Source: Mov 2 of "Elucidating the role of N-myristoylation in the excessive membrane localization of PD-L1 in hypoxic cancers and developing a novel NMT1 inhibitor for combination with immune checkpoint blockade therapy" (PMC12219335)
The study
The authors work with human oral squamous carcinoma cells and mouse tumours, and study N-myristoylation (attachment of the fatty acid myristate to proteins by the enzyme NMT1), the immune checkpoint protein PD-L1, and CHP1, a protein with an N-terminal myristoylation site.

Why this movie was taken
It is part of the tests of PCLX-001, an N-myristoyltransferase inhibitor. A live SCC9 cell carrying PD-L1-eGFP (green) and CHP1-mCherry (red) plasmids is filmed by confocal fluorescence microscopy with 1 µmol (as written; probably 1 µmol/L) PCLX-001. Single merged panel, with no untreated control in view. The printed clock runs from 0 to 360 min; 73 frames, so about 5 min apart if evenly spaced. Scale bar 10 µm. The paper does not say exactly when the drug was added relative to 0 min, or whether frames are single planes or projections.

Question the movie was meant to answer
Where are PD-L1 and CHP1 in the cell during inhibitor treatment, and does their distribution or overlap change over time?

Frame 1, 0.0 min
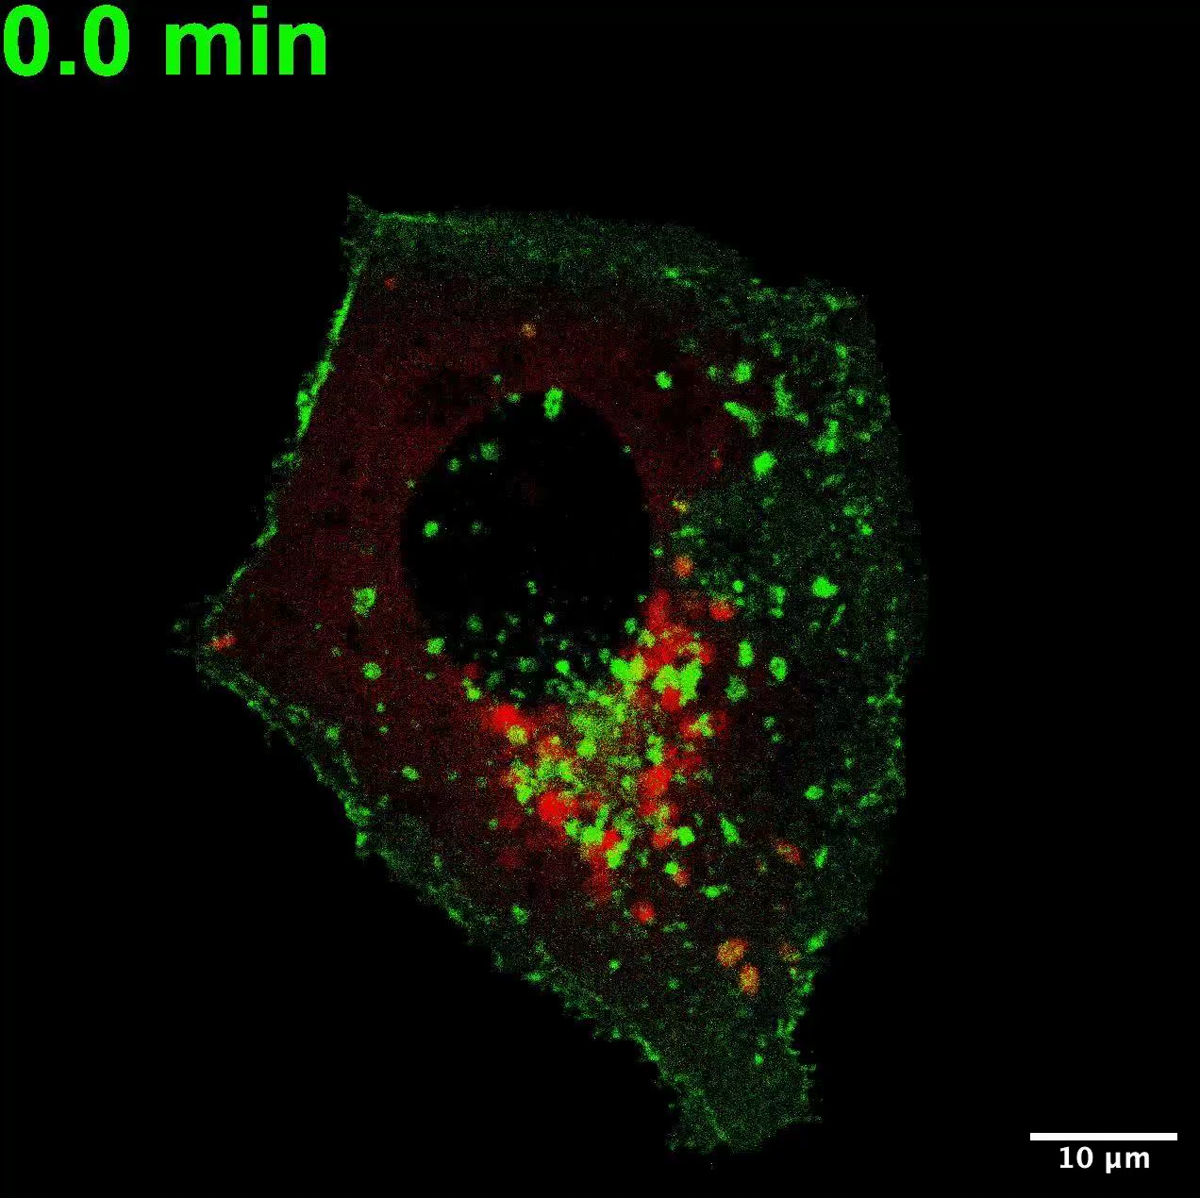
This squamous carcinoma cell is carrying PD-L1 through its secretory and endocytic system. PD-L1 is a transmembrane protein; from other work, it travels through the ER and Golgi to the surface, where it can inhibit T cells through PD-1, then is continuously internalised and either recycled or sent through late endosomes to lysosomes (PMC9951344). CHP1 is a calcium-binding protein whose myristate helps it associate with membranes. NMT1 usually adds myristate during translation, so PCLX-001 should mainly affect newly made CHP1, over hours, and any effect on PD-L1 is probably indirect.

At clock zero, the cell is well spread and PD-L1 occupies both ends of its route: it outlines the plasma membrane, most strongly along the straight edge beside the nucleus and more thinly along the long edge leading to the narrow tip, and fills many puncta, densest beside the nucleus, probably Golgi and endosomes. Puncta overlying the nucleus probably lie above or below it. CHP1 is faint through the cytosol, absent from the nucleus, and concentrated in rounded juxtanuclear bodies. These intermingle with PD-L1 carriers but mostly remain distinct; only a few, including a pair toward the narrow end of the cell, carry both signals. The CHP1 bodies could be lysosomes, where mCherry survives acidity that dims eGFP, so overlap may be underestimated. Drug exposure before this frame is unknown, making this a reference rather than a proven untreated state.

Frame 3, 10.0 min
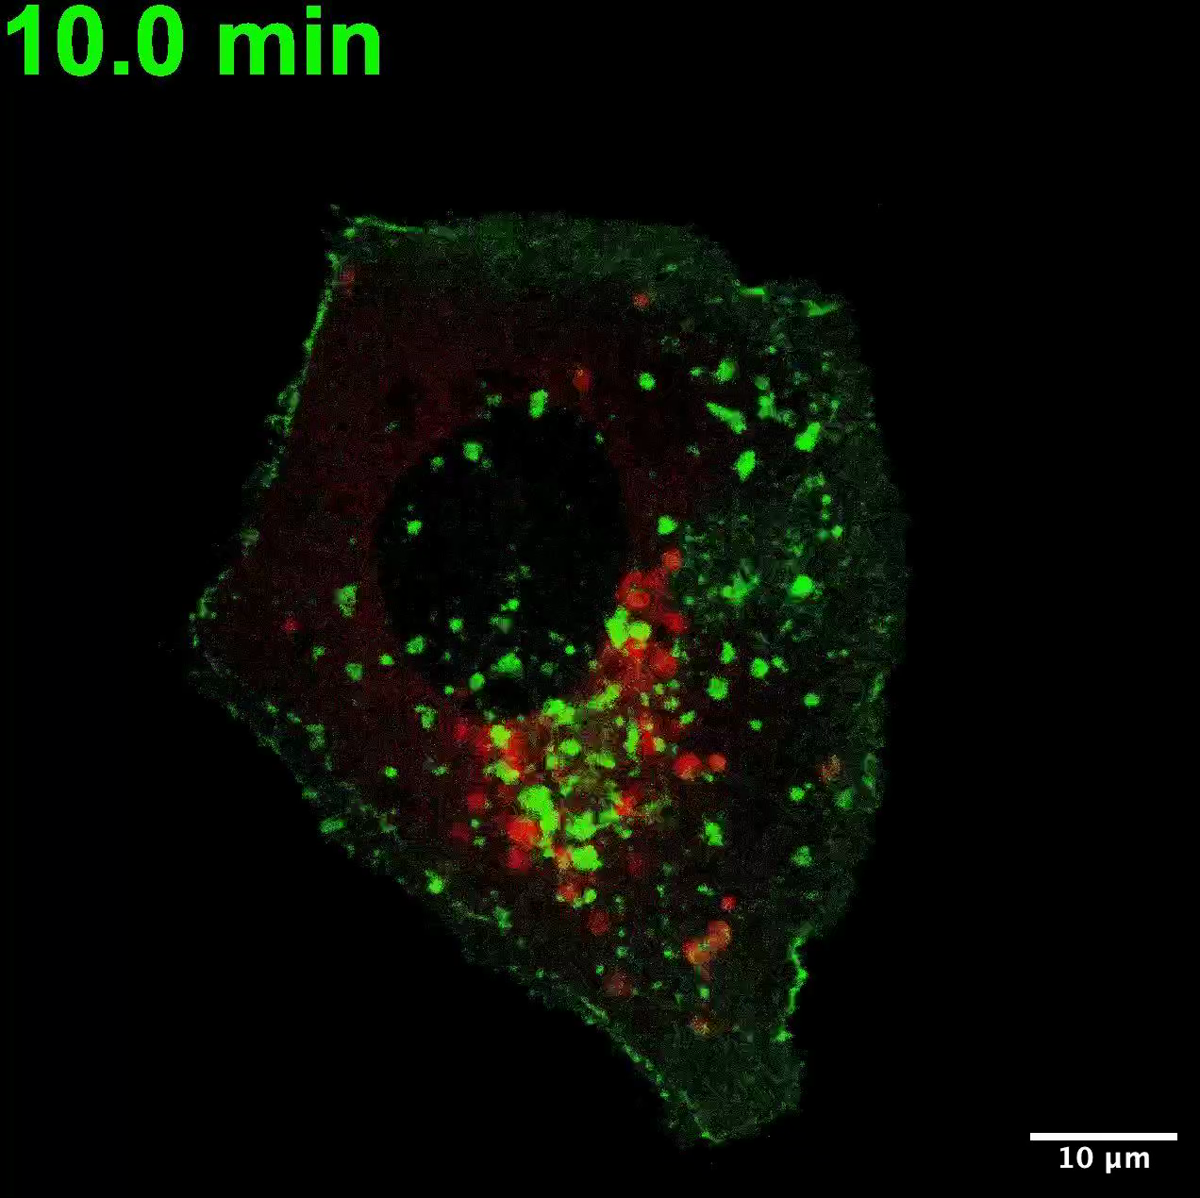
The cell keeps both compartments in motion without reorganising either, as expected for organelle traffic this early, whether or not the inhibitor has begun to act. The outlying CHP1 bodies move most: they appear at new sites around the far side of the nucleus and toward the cell edge, probably carried along microtubules, though five-minute gaps prevent following each one. Many peripheral PD-L1 carriers hold their places relative to the nucleus, so they are probably slower or tethered.

In the juxtanuclear cluster, PD-L1 gathers into coarser clumps among the CHP1 bodies, which could be crowding or fusion, yet most stay distinct. Mixed structures persist toward the narrow end, briefly lined up and then regrouped, suggesting shared endolysosomal compartments. PD-L1 still marks the surface, though more faintly by 10 min along both the straight edge beside the nucleus and the long edge to the tip. That dimming, and the fainter cytosolic CHP1, could reflect focus or bleaching, so neither shows internalisation or loss of protein.

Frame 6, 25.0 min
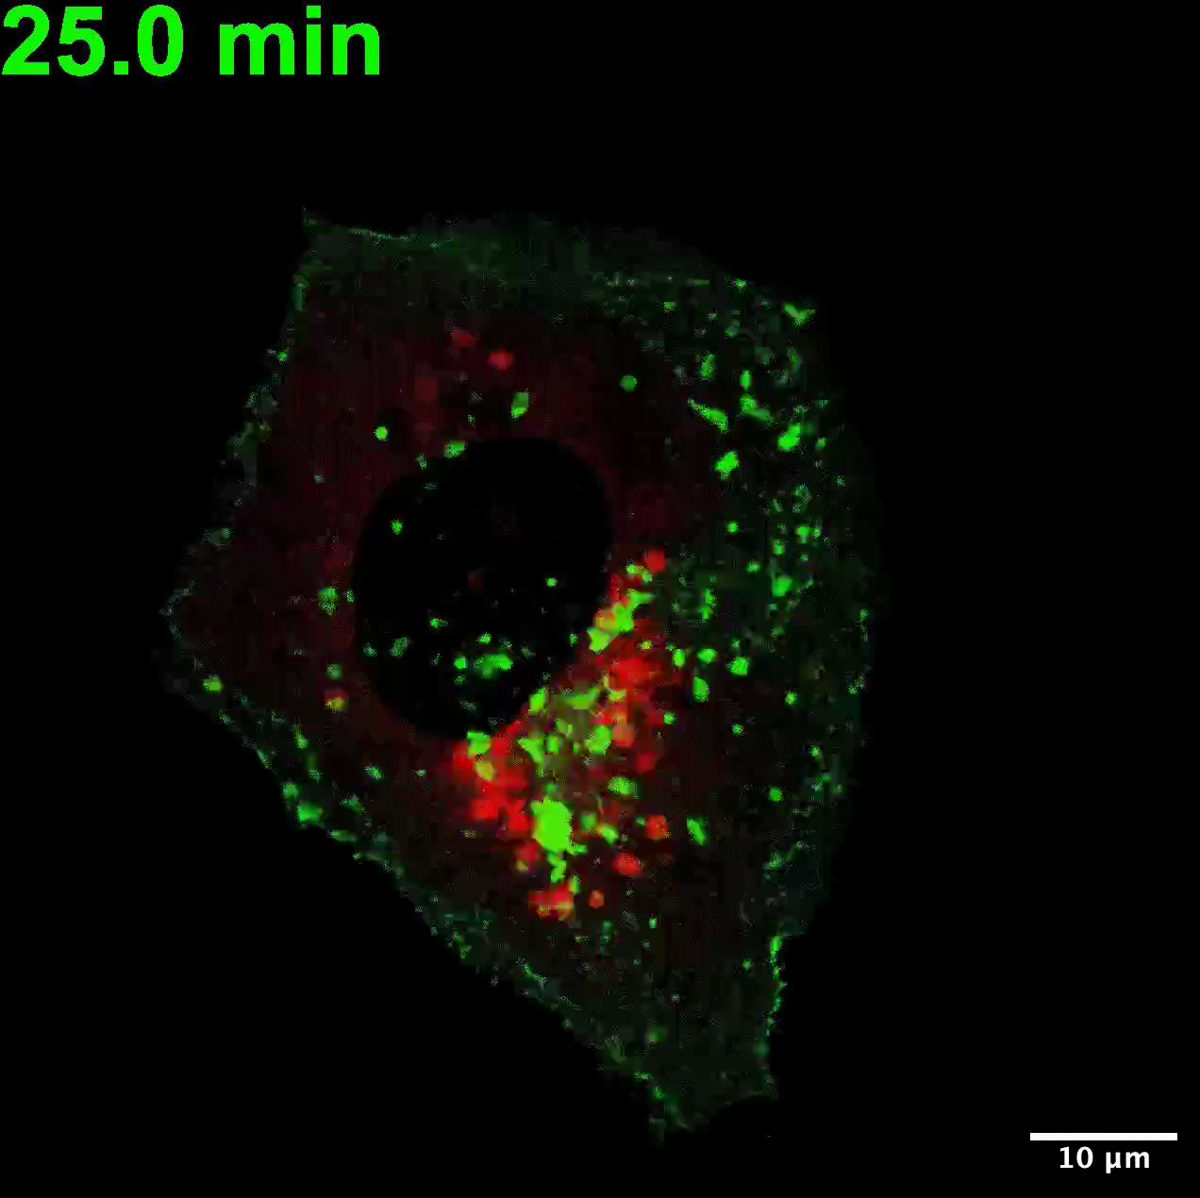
The cell is concentrating its CHP1 bodies beside the nucleus, while PD-L1 carriers gather among them. The mixed pair toward the narrow end lies nearer the cluster at 15 min and is no longer evident there by 25 min; inward transport, probably dynein-driven, could explain this, though bodies may also leave focus. Traffic is not purely inward, since separate CHP1 bodies now lie on the far side of the nucleus.

Within the cluster, PD-L1 forms one large clump that persists from 15 min onward, so it is more than a momentary encounter; endosome fusion or tight packing could produce it. CHP1 bodies flank the clump and a fainter PD-L1 meshwork, probably Golgi, without merging with them. Double-labelled structures appear only singly, most recently beside the nucleus.

PD-L1 still lines about half of the straight edge beside the nucleus at 20 min but looks broken and dim there at 25 min, while the long edge to the tip does not lose it. A whole-cell focus change would probably affect both, so local membrane remodelling or internalisation is possible, but one frame cannot decide, and nothing here yet demonstrates an inhibitor effect.

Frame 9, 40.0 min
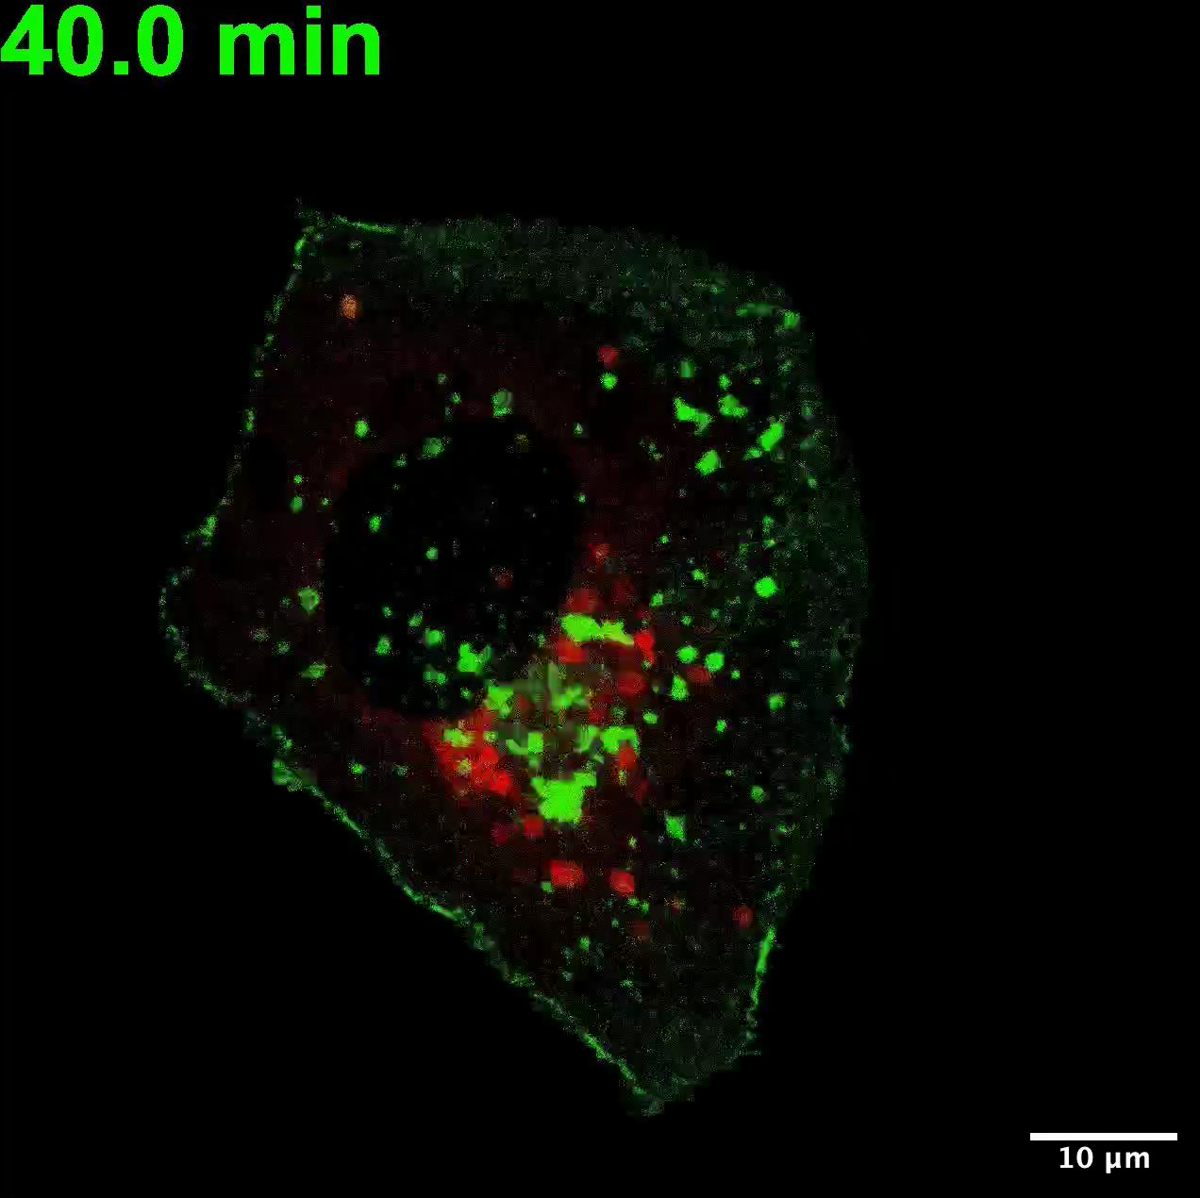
The cell strengthens PD-L1 at its surface along the long edge to the narrow tip while its internal carriers continue to regroup. From 30 to 40 min PD-L1 forms a thin, increasingly continuous line on that long edge, whereas the edge beside the nucleus, which broke at 25 min, only partly refills and stays dotted. Fewer puncta beside the long edge at 40 min could mean carriers moved or fused, but a shift in focal plane would also sharpen the membrane. The narrow tip has drawn back about 1.5 µm.

Beside the nucleus, PD-L1 organises into a core: the faint Golgi-like meshwork persists, and the large clump holds its place at the core's outer edge. CHP1 bodies mostly flank this core, as lysosomes or late endosomes would around a microtubule-organising centre. The inward concentration noted at 25 min does not continue: by 40 min the flank is sparser, and isolated bodies lie nearer the cell margins, including a double-labelled one at a far corner. Two-way microtubule transport could explain this. Cytosolic CHP1 is fainter, but bleaching or focus could contribute, and lasting new overlap with PD-L1 is not evident.

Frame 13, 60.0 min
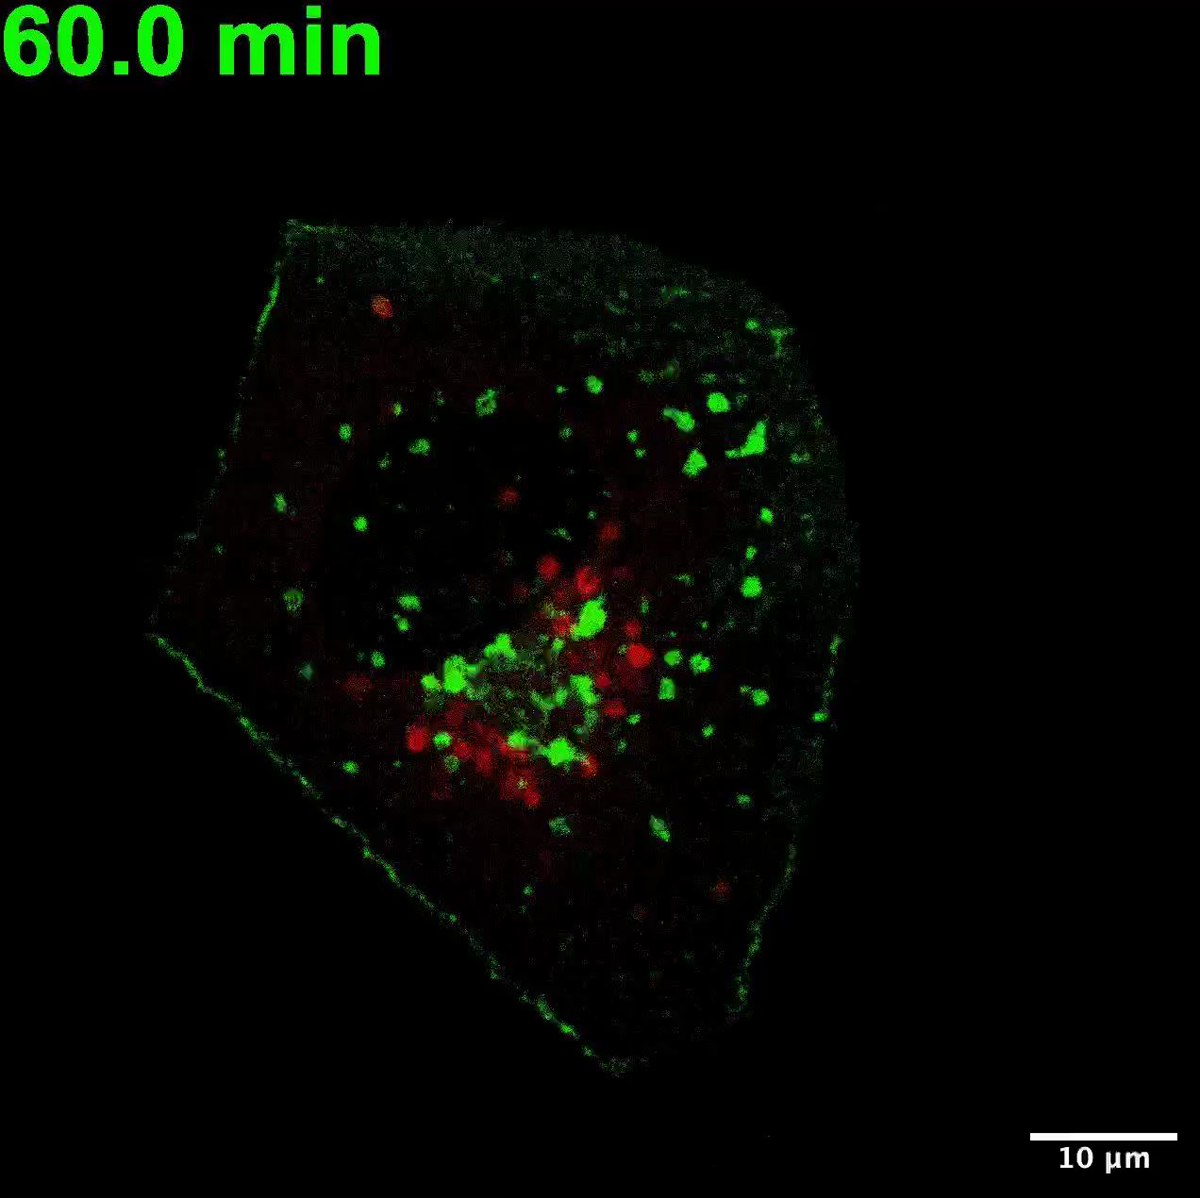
The cell draws its CHP1 bodies into a rim around the PD-L1 core while its narrow tip retracts. Most isolated bodies toward the narrow end are gone by 50 min, though one stays out near the margin through 60 min, as a crescent thickens around the core, probably through inward microtubule transport. The tip draws back about 3 µm, and the CHP1 cluster moves about as far the same way while the far margin stays put, favouring real retraction that carries the organelles with it.

The large PD-L1 clump is compact at 50 min and smaller and irregular by 55 min, so it was probably a cluster of endosomes that can come apart, although part of it may have left focus. By 60 min the CHP1 bodies look more separate, but both markers have lost over a third of their signal in one interval, which probably exaggerates that gap and points to focus or detection rather than protein loss.

Small mixed spots at the rim around 50 to 55 min mostly do not last, but the double-labelled body at the far corner stays through 60 min. Its PD-L1 share falls somewhat, which acid quenching of eGFP, degradation or a separating carrier could explain. PD-L1 still lines the surface.

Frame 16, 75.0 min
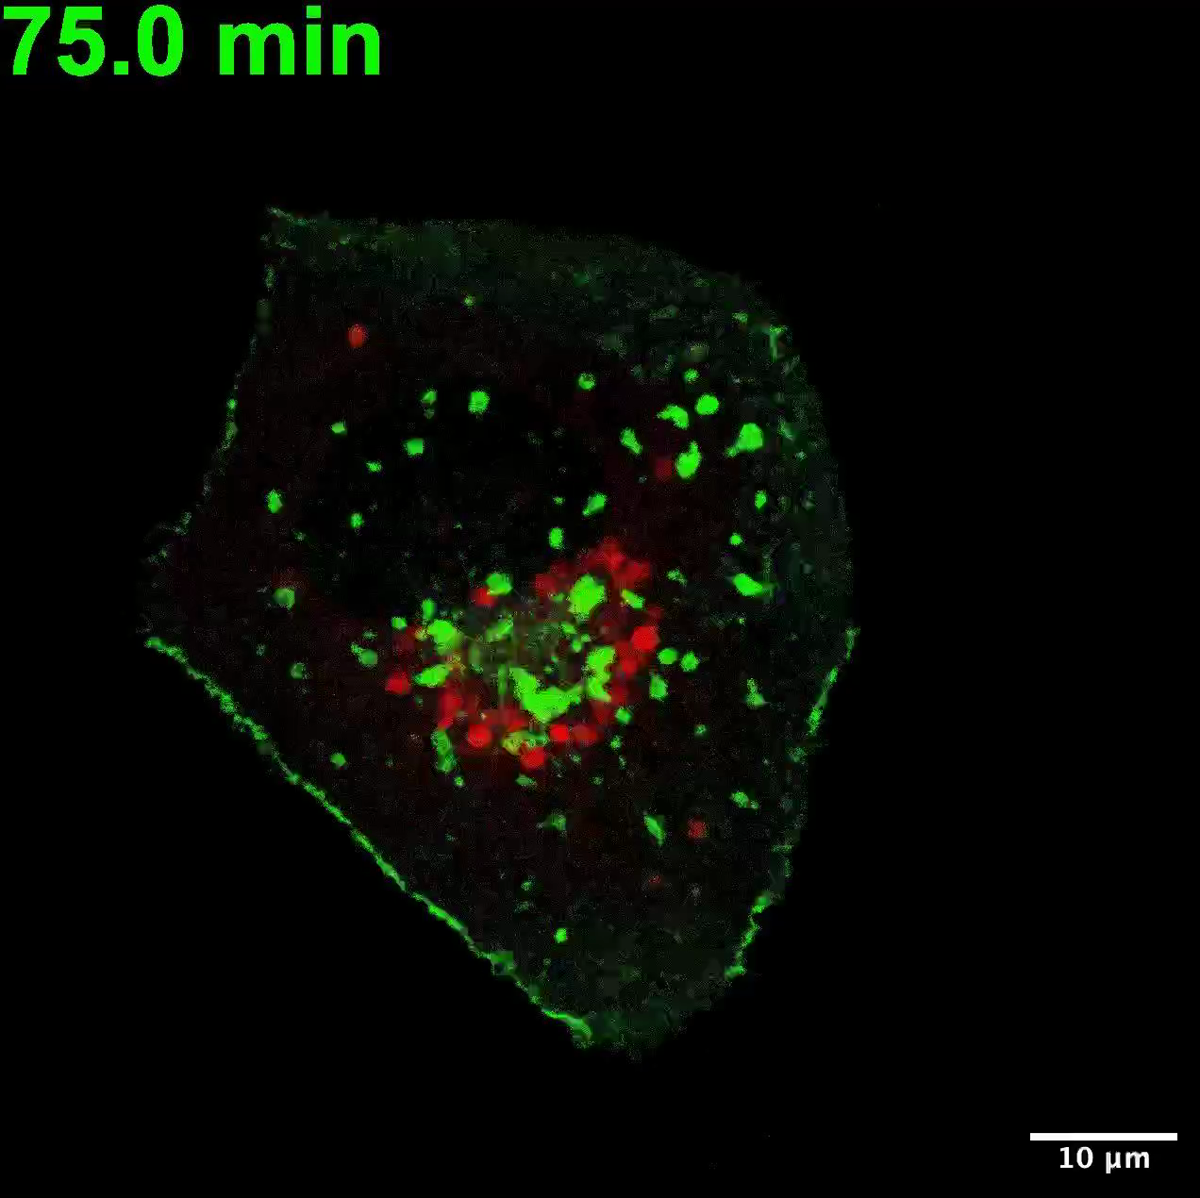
The cell now holds its CHP1 bodies in a nearly continuous ring around the PD-L1 core, and nucleus and core together lie about 2 µm farther from the narrow tip. Since both move the same way while the tip keeps withdrawing, movement of the nucleus and its microtubule-organising centre as a unit explains the shift better than transport within the cluster. Inside the ring, PD-L1 carriers regroup into a broad clump on the side away from the nucleus, probably clustered endosomes. Contact between the compartments is extensive, but clear double labelling is limited to a few rim spots at 75 min, so lasting mixing is not shown.

The far-corner body moves about 2 µm, mostly by 65 min, and its PD-L1 share by 75 min is about half that at 50 min, even as PD-L1 brightens elsewhere. Quenching of eGFP, degradation of PD-L1 or separation of a touching carrier could each do this.

PD-L1 still lines the surface. Both markers fall to about a quarter of their 55 min signal at 65 to 70 min and recover together, which points to focus or detection rather than protein turnover. The narrow tip is drawn back about 1 µm more and blunter, favouring real retraction.

